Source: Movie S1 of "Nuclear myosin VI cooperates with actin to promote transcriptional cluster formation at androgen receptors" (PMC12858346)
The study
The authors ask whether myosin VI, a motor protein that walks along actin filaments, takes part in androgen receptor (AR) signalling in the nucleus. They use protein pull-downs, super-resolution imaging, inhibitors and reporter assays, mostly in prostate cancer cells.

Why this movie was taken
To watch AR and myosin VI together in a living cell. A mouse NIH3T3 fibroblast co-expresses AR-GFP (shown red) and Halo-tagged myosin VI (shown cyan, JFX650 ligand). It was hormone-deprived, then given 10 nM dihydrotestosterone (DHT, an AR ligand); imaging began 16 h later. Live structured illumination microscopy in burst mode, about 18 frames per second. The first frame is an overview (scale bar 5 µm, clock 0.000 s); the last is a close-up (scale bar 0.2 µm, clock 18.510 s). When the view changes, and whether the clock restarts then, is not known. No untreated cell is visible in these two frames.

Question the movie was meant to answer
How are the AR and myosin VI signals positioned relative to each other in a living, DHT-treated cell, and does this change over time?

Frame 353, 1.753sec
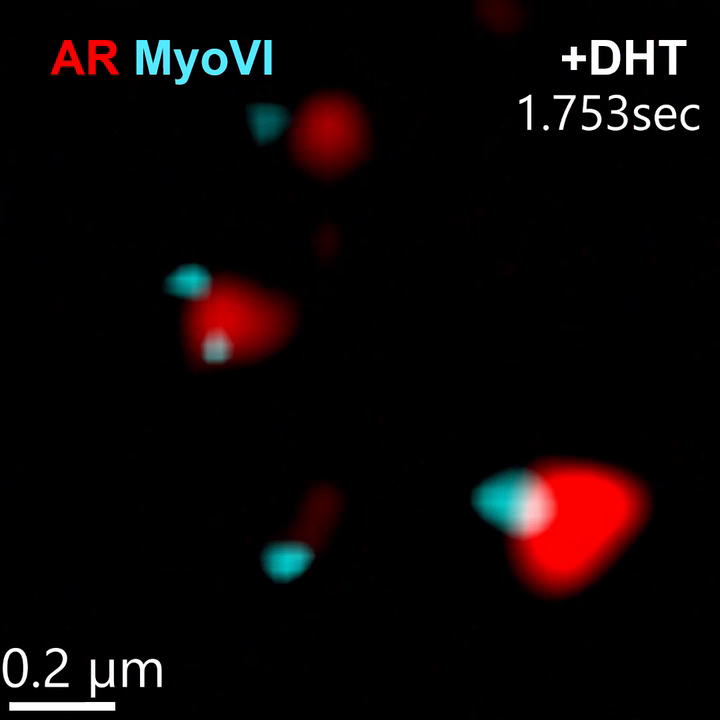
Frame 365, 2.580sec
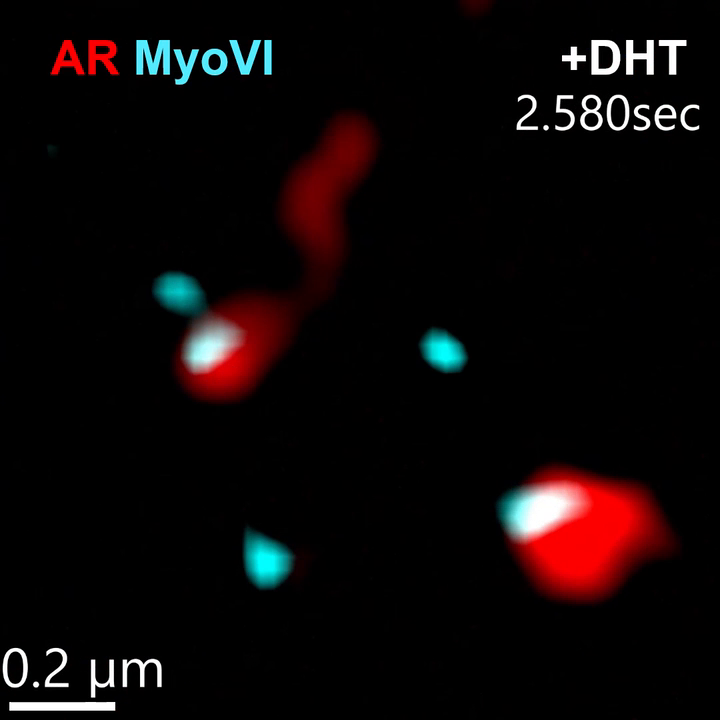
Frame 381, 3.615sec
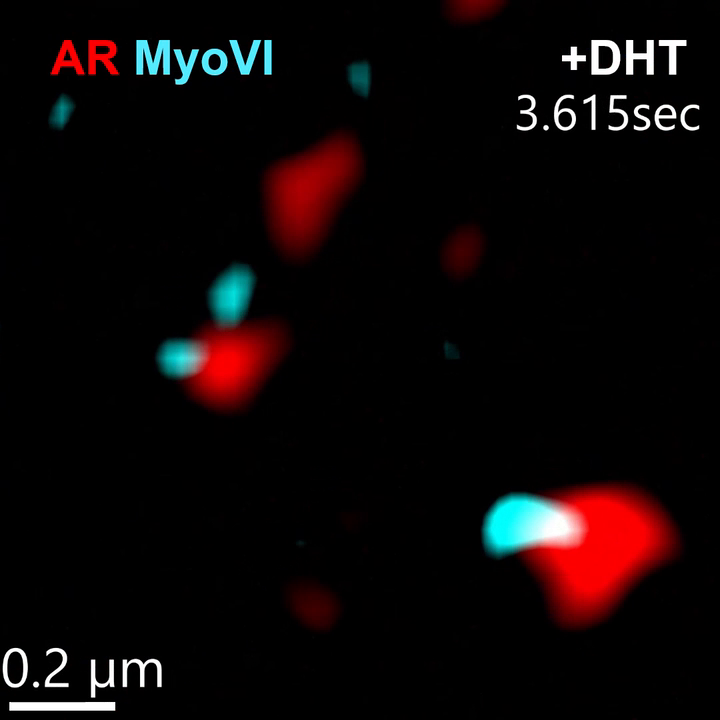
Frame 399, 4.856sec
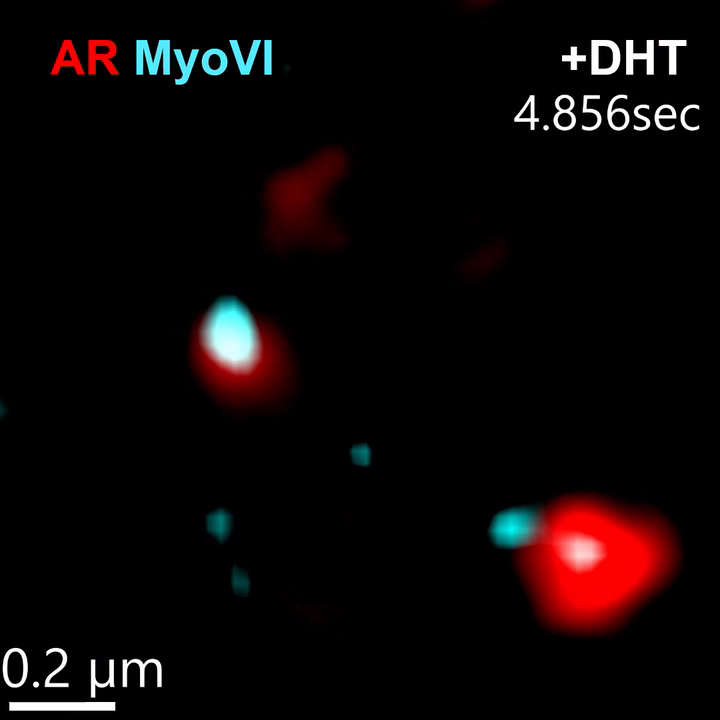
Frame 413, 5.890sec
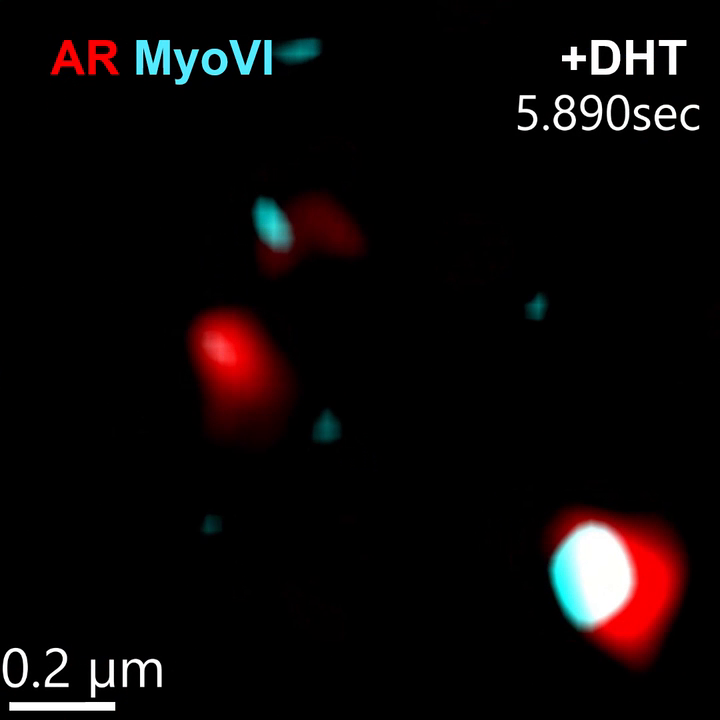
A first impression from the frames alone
Myosin VI returns again and again to one lasting AR focus, in episodes of about 1 to 7 s. Seen: overlap from about 1.1 to 7.5 s with a dip near 4.7-5.1 s, a nearly bare period, a short return at 8.6-9.4 s, then a long stay from 9.8 to about 16.9 s. AR persists through every bare interval. The right-margin focus also pairs, loses and regains motor. Known: single steroid receptors bind chromatin for seconds at most, so a site that keeps recruiting motor needs a longer-lived platform. Inference: the motor may bind in bursts to a lasting coactivator, polymerase or actin site, possibly tracking transcriptional activity. Axial motion could mimic part of the blinking.

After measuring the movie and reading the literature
Motor protein repeatedly returns to lasting receptor clusters
In two hormone-treated cells, myosin VI spots come, go and come back at lasting androgen receptor clusters more often than at nearby places in the same nucleus (47 of 52 and 36 of 39 clusters), but the paper had already measured such repeated contacts and the cause is untested.

Untested first: no vehicle-treated live cell, no 3D series and no transcription marker exist, so DHT dependence, motor focal motion and any link to transcription stay open.

Seen: myosin VI visits a lasting androgen receptor (AR) cluster, leaves and returns. At the large focus, motor overlaps from about 0.7 to 7.5 s, nearly vanishes at 7.7-8.4 s, is back at 8.55-9.4 s, stays from 9.8 to about 16.8 s, then is gone. AR persists at equal brightness. The first gap is not empty: a faint speck remains.

Does this exceed chance? In Movie S1, arrival is faster than at displaced positions for 47 of 52 AR foci, pooled 0.302 against 0.053 per second; departure is slower, 0.747 against 1.319 per second. Two or more stays of at least one second occur at 32 of 52 foci, against 119 of 2,600 displaced tracks. In the one other cell, shown in both Movies S2 and S3, arrival is faster at 36 of 39 foci, pooled 0.745 against 0.256 per second. Rotating the AR coordinates by 180 degrees gives the same low values (all). Individually, only 33 of 52 and 23 of 39 foci reach the top 5% of their own displaced occupancies.

What counts against a strong reading? AR is modestly dimmer without motor at 29 of 47 and 24 of 37 foci, so focal motion may explain some gaps. Brightness-matched motor tracks last longer near AR in Movie S1, but not in two of four bins in Movie S2. Red display at motor spots inflated an early AR-motor correlation; corrected, it is 0.08-0.11. Sampling of 0.21 s and sliding reconstruction make brief events unreliable.

Bursts? Visit lengths fit memoryless switching. Gaps are slightly more variable than that in both cells (0.85, upper limit 0.84; 0.86, upper limit 0.81). Weak clustering of returns is possible, but threshold flicker would look the same. The lasting platform may simply be the AR cluster, whose molecules exchange within seconds elsewhere. Shared open nuclear space is not excluded.

The source reports the core phenomenon: contacts near 1 s, 2.27 s without contact, this same focus with and without motor in Fig. 3A, and about 9-25 contacts in Fig. S2B. Its longest contact, 1.6 s, is shorter than the stays of about 7 s here, perhaps from shorter tracks or another contact rule (inference). What this check adds is a chance comparison in two cells. Real, largely in print, with cause open.

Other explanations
1. Chance passage as the whole account: about 3%. Displaced and rotated controls reject it in both cells. For single foci it is not always rejected: 19 of 52 and 16 of 39 are not in the top 5%.
2. Focal motion as the main cause of gaps: about 17%. For: AR is somewhat dimmer when motor is absent (median ratio 0.95, dimmer at 29 of 47 foci in S1; 0.87, 24 of 37 in S2). Against: the large focus does not dim, and the dimming is small. Motor moving above or below AR cannot be excluded.
3. Flicker around the display cut-off or motor amount falling without full release: about 20% contribution. The speck at 7.7-8.4 s supports it; thresholds 60-150 keep the enrichment.
4. Colour crosstalk or shift: under 5%. Bright motor-free AR shows little motor (median 3). Red display at cytoplasmic motor spots is variably non-zero; subtracting it lowers the AR-motor time correlation from about 0.30 to 0.08-0.11 but leaves the enrichment. Mean offset is under half a pixel in S1, about 1.7 px in y and 1.5 px in x in S2, small beside the 8 px disc used there.
5. Both proteins confined to the same open nuclear space: about 12%. Displaced and rotated points control for it only partly.
6. Transcription-coupled bursts: about 5%; untested.

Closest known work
Nearest: PMC12858346 (source; opened). Same focus, repeated contacts and contact/no-contact times measured. Left as new: the comparison with displaced and rotated positions, per-focus arrival and departure rates, and stays of several seconds.
PMC8924246 (passages opened): myosin VI anchors polymerase II clusters; live single-molecule diffusion; no visits to AR foci in passages read.
PMC9841400 (passages opened): AR foci exchange with half-time 3.8 s, MED1 foci 3.1 s; no myosin VI in passages read.
PMC5482060 (passages opened): steroid receptor dwell times, GR events from 0.2 to 47 s, so 'seconds at most' is too strict.
PMC4929003 (passages opened): polymerase II clusters of about 8 s on a lasting gene locus; same kind of behaviour, different protein.
PMC10415302 (passages opened): coactivators join hubs transiently, in fly embryos over minutes.
PMC5707354 (abstract in search only): myosin VI interacts with nuclear receptors.

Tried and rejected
Withdrawn: my earlier claim that AR content is nearly independent of motor. AR is modestly dimmer without motor in 29 of 47 (S1) and 24 of 37 (S2) foci, and AR-motor correlation is small but positive, 0.08-0.11.
Withdrawn: pooled variation (1.08, 1.14) as proof of memoryless switching; the within-focus test shows gaps slightly over-dispersed in both cells.
First track set used too large a nuclear mask and included likely cyan-derived foci; replaced. An early S2 run had only 14 foci; replaced by 39.
Motor-track lifetime near against away from AR, brightness-matched: longer near AR in all four bins in S1 (0.47/0.38, 1.02/0.73, 1.65/0.99, 3.74/2.56 s), but in S2 shorter in two of four (0.35/0.50, 0.99/1.06, 2.36/1.71, 4.66/3.42 s). So longer retention near AR is not secure.
Occupancy does not rise steadily with AR brightness (0.38, 0.26, 0.58 by third; a check, early mask).
Movie-wide flicker rejected: swapped-focus correlation 0.01; mean signals flat, no marked bleaching.

